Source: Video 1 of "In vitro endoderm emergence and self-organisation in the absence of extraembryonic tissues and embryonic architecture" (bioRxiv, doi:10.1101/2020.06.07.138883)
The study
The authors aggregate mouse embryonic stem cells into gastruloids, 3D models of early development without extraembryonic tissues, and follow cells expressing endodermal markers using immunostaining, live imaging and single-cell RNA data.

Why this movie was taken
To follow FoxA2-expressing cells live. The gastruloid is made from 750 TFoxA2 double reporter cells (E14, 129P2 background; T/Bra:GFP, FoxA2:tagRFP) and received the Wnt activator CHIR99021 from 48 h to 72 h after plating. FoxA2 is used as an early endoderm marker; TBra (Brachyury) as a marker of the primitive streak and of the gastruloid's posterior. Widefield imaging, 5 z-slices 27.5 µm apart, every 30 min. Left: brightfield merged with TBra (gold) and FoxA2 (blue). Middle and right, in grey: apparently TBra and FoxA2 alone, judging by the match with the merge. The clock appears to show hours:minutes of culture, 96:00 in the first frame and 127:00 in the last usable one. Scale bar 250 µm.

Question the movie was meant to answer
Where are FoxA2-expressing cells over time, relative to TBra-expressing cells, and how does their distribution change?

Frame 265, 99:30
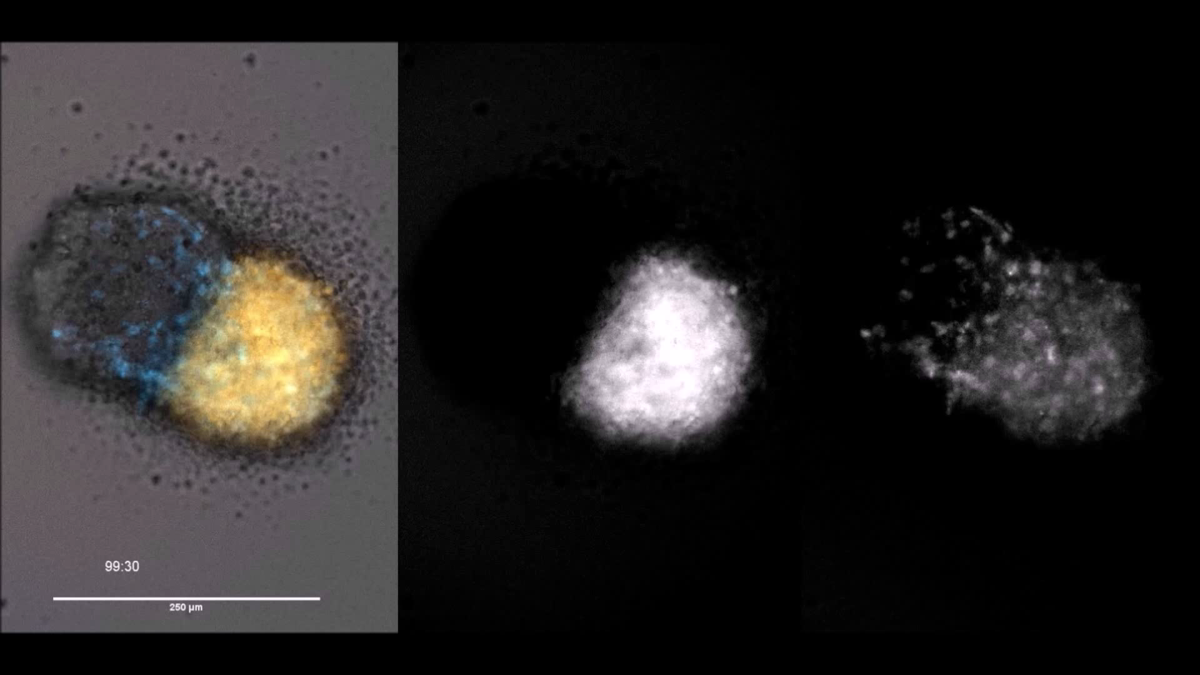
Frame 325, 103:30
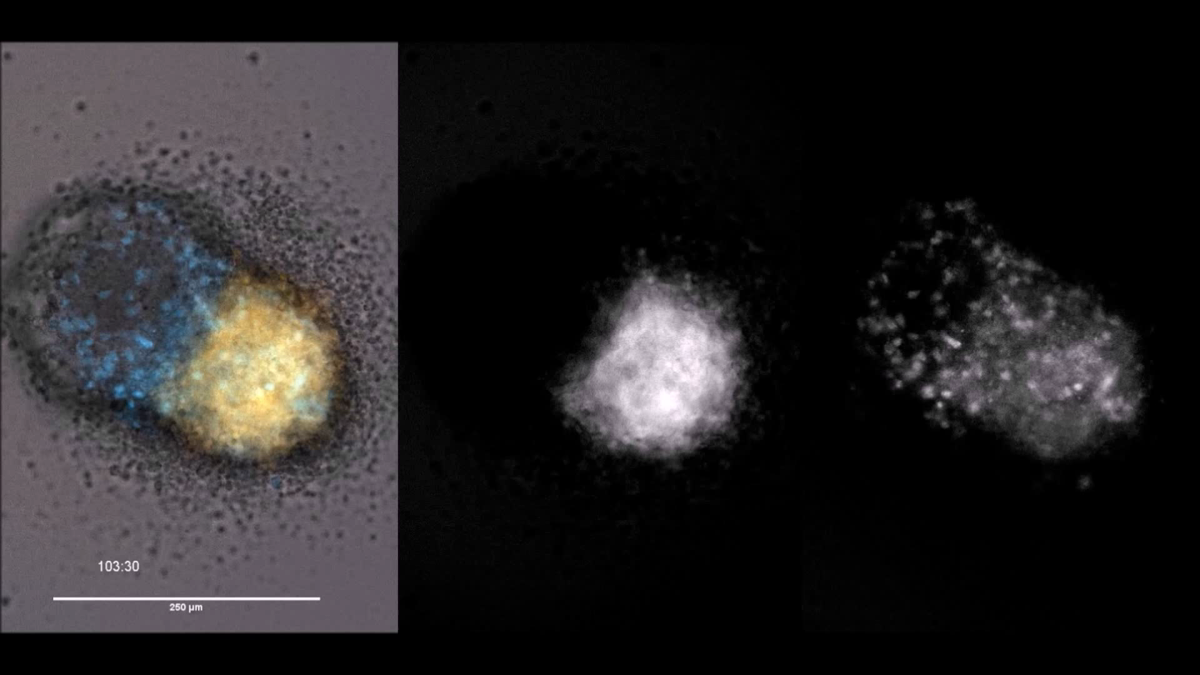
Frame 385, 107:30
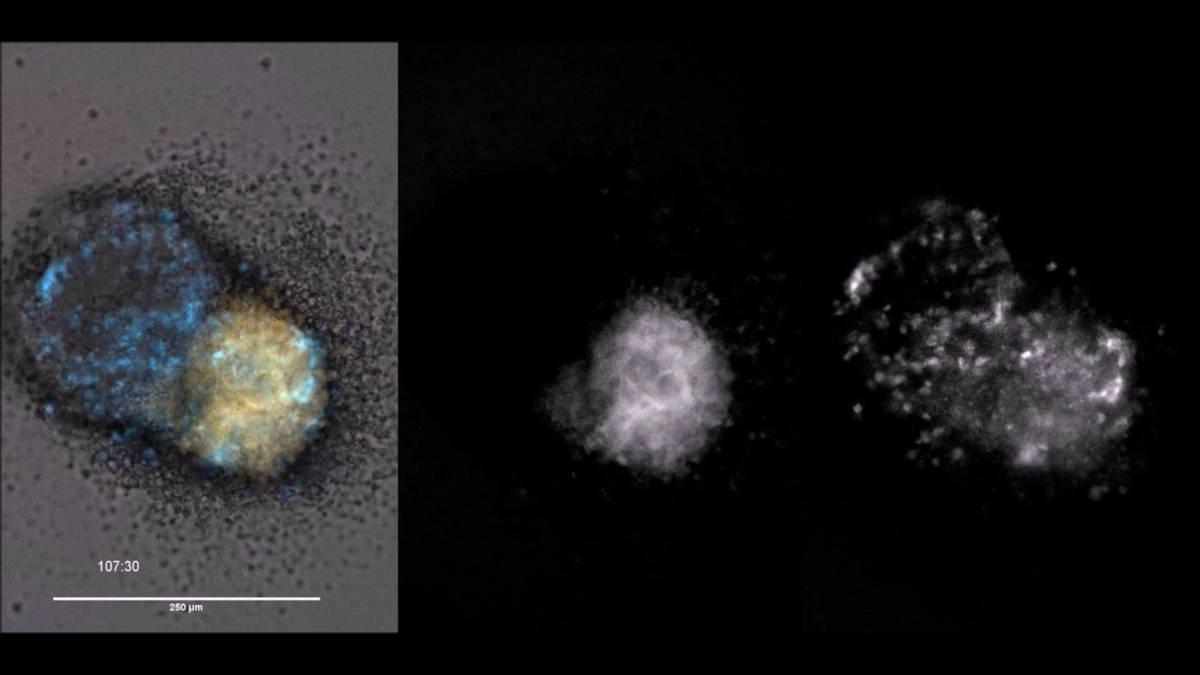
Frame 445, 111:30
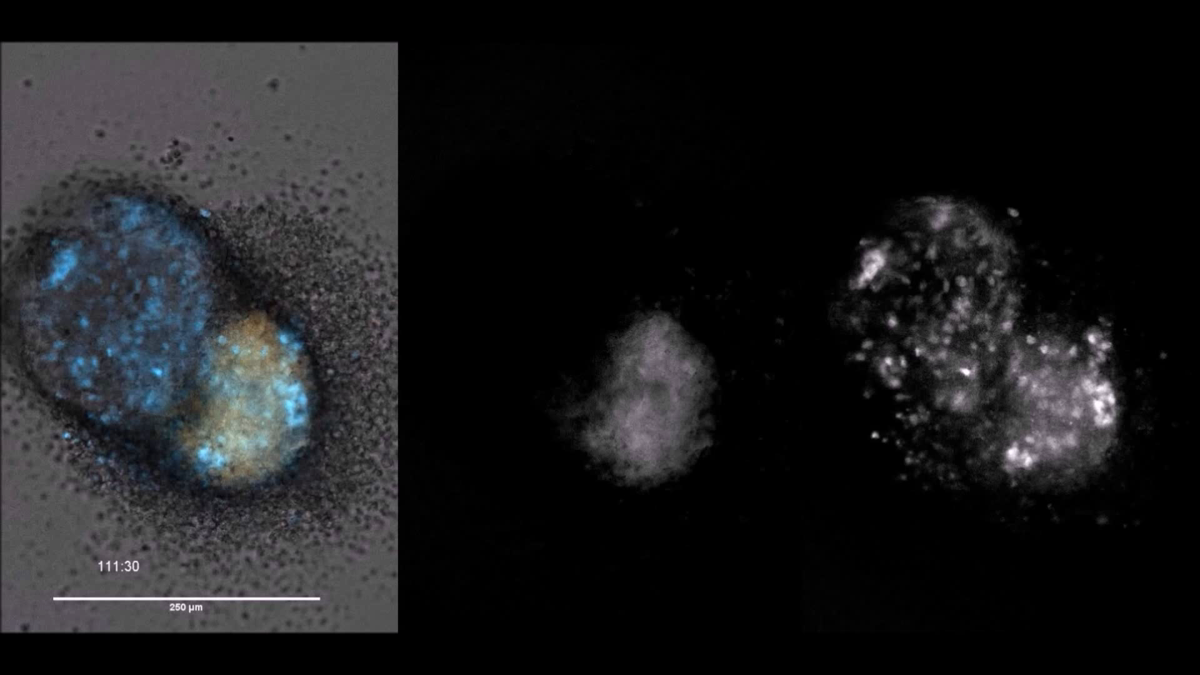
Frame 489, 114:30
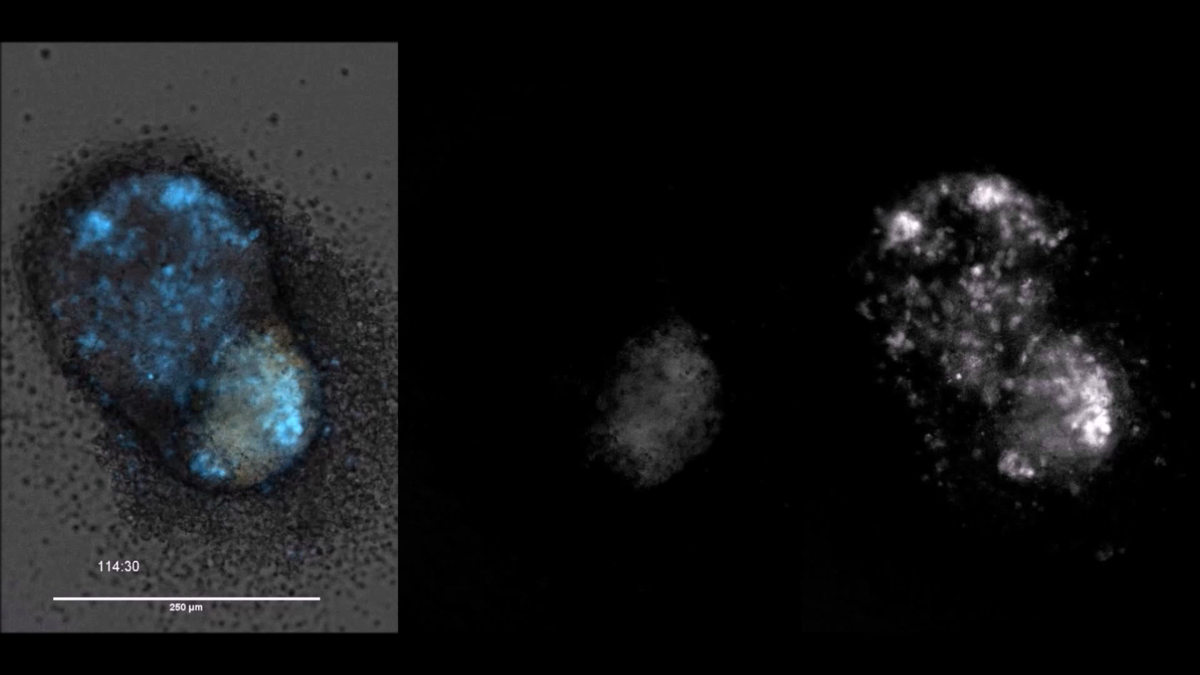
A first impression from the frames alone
FoxA2 signal grows in tissue with no visible TBra reporter, and the larger mass forms at the pole opposite the TBra domain. Seen: scattered FoxA2 spots multiply ahead of a sharp TBra boundary (99:30 to 103:30), cluster near the anterior tip from about 106:00, and become the larger of two masses by 127:00. Posterior FoxA2 signal stays about level (earlier notes), and the anterior half shows no GFP in any displayed frame. Established: GFP usually outlasts transcription by many hours, so cells that had just left a TBra-high state should carry some signal. Inference: many anterior cells probably switched FoxA2 on, or divided, in place, having left the TBra state long before or passed through it only weakly. This would be a FoxA2 route spatially separate from the visible streak-like domain. Weak GFP below the display range is the main alternative.

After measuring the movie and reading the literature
FoxA2 cells already lie outside the Brachyury pole
In the one mouse embryo model filmed, about a fifth to a quarter of the spots carrying an early endoderm marker already lay outside the Brachyury-positive rear at the start, and signal in the front half then grew about 8- to 11-fold, but the movie cannot show whether cells arrived, divided or switched the marker on there.

What the movie cannot test comes first: whether anterior FoxA2 cells ever expressed TBra, and whether they arrived, divided or switched FoxA2 on in place. GFP is clipped in the anterior half, and cells cannot be followed at 30 min intervals. There is one gastruloid and no second movie.

The observation itself is confirmed. Anterior FoxA2 signal rises 7.6-fold from 97.5 to 127 h with a fixed gate, while posterior signal stays at about 130-165; the anterior overtakes near 114 h and ends 2.3 times larger. A moving gate gives 11-fold. Spot counts rise at every threshold and background is stable.

The start is the informative part. After correcting a small panel offset, 51 of 182 FoxA2 spots lie more than 30 um outside the TBra domain at 96:00, and 25-32 of 122-153 over the next three hours, with none in the control medium. The drop after the first frame, whose display differs, makes the later figure safer. Only 1-7 of these are beyond 100 um. This conflicts with the paper's statement that FoxA2+ cells in this movie are "initially exclusively" posterior, but agrees with its own fixed gastruloids and its own Fig. 6C panel.

"No visible GFP" holds for all but 1 of 2,064 anterior spot-frames, yet the tissue is displayed darker than nearby medium. Isolated shed GFP-positive particles stand only about 6-28 levels high, so a lone TBra-expressing cell could be hidden. GFP in the pole halves in about 5 h, all losses included, so earlier TBra expression could also have faded; related gastruloids are mainly T-positive at 72 h.

Several measurements go against mainly in-place growth. Before 106 h, spots more than 60 um out double every 2.4 h, too fast for division alone, and the anterior fills from the waist outward. Some anterior-ward flow is measured. Flux gives 7-47% of the early gain, by a method that loses about half of realistic motion. After 106 h, spot doubling near 20 h needs no import.

My reading (inferred, about 65%): cells already sorted from the TBra pole before filming are joined by arrivals and newly bright cells, then coalesce. A T-independent lineage is untested (about 12%). Separate T and Foxa2 territories are known in the embryo, and FoxA2/E-cadherin sorting in gastruloids. The finding is thus largely in the source paper; what is left is a counted correction to one sentence.

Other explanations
1. Export from the TBra domain during the movie (the authors' reading). As the only source of anterior cells, about 10%: 25-32 anterior spots precede it. As a substantial contributor before 106 h, about 80%: fast growth, waist-outward filling, flow.

2. Anterior cells carry GFP below the display floor. For: clipping; isolated shed GFP+ particles, probably dying, rise only about 6 (median) to 28 (maximum) levels while the mass reads about 150-245 at 103-109 h, so a lone GFP+ cell could be hidden. Against: 1 of 2,064 spot-frames positive and a sharp boundary. About 45% that a substantial fraction hold some GFP; not decidable.

3. TBra expressed earlier and GFP lost. GFP in the pole falls from 203 (106 h) to 49 (116 h), halving in about 5 h with all losses included. T is widespread at 72 h in a related study. About 60% for most anterior cells; overlaps with 2.

4. FoxA2 switched on in cells that never expressed T: about 12%; untested.

5. Gain, focus or roll as the main cause of the rise: about 5%. Background is stable and counts rise at every threshold, but the gastruloid turns about 60 degrees in plane, and roll in z is not excluded as a contributor.

6. Debris or autofluorescence posing as early anterior spots: about 10% for most of them. The medium strip gives none and fixed stains agree, but the fall from 51 to 30 in 30 min shows some 96:00 spots are unstable.

7. Floor plate or notochord rather than endoderm: the movie cannot say; CDH1, SOX17 and EpCAM stains in the paper favour endoderm.

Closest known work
Nearest: the source preprint 10.1101/2020.06.07.138883 (opened). Same: anterior FOXA2+ TBra- clusters at 96 h in fixed samples, and the growing anterior mass in this movie. Different: it states an exclusively posterior start for the movie. What is left as new is only that correction, with counts, in one gastruloid.

PMC9033300, Hashmi et al. 2022 (opened): few salt-and-pepper Foxa2+ cells at 72 h in mainly T-positive aggregates; E-cadherin islands flow to a pole and become FoxA2/Sox17 endoderm without EMT. Same: early scattered FoxA2 cells and sorting. Differs: the endoderm pole is at the T-rich tip, and most E-cad+ cells carry T at 72 h, which favours earlier T exposure.

PMC8277579, Scheibner et al. 2021 (opened in passages): T+ mesoderm and Foxa2+ endoderm progenitors already segregated in mouse epiblast; T-GFP/Foxa2-tagRFP ES line used in directed differentiation. Same: separate territories. Differs: no gastruloid film.

PMC5702072 and PMC4302915: seen in search only, not opened. Anlas 2021 and Pour 2019: known only through the source discussion, which credits Anlas with early anterior segregation of Foxa2+ cells.

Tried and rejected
Spot linking across gates: net crossings -9 to +13, link rate 0.62 against 0.44-0.50 null; not used. Optical-flow budget: passed a pure 6 px shift but failed realistic tests (3 px recovered as 1.4, 6 px as 3.6 with 30% scrambled), so it gives no exclusion of migration. Pattern correlation 0.32 at 0.5 h, 0.17 at 1 h, mirror control about 0.1: cells cannot be followed. Reading GFP in anterior cells: blocked by clipping. FACS as proof of TBra-negativity: rejected, GFP gate looks insensitive. My first counts used slightly misregistered panels; replaced by a check. My earlier "throughout to the tip" wording was narrowed, since only 1-7 spots lie >100 um out at 96.5-99 h. Flow near the waist turns slightly backward (to -1.4 um/h) at 106-110 h, against continued export then.

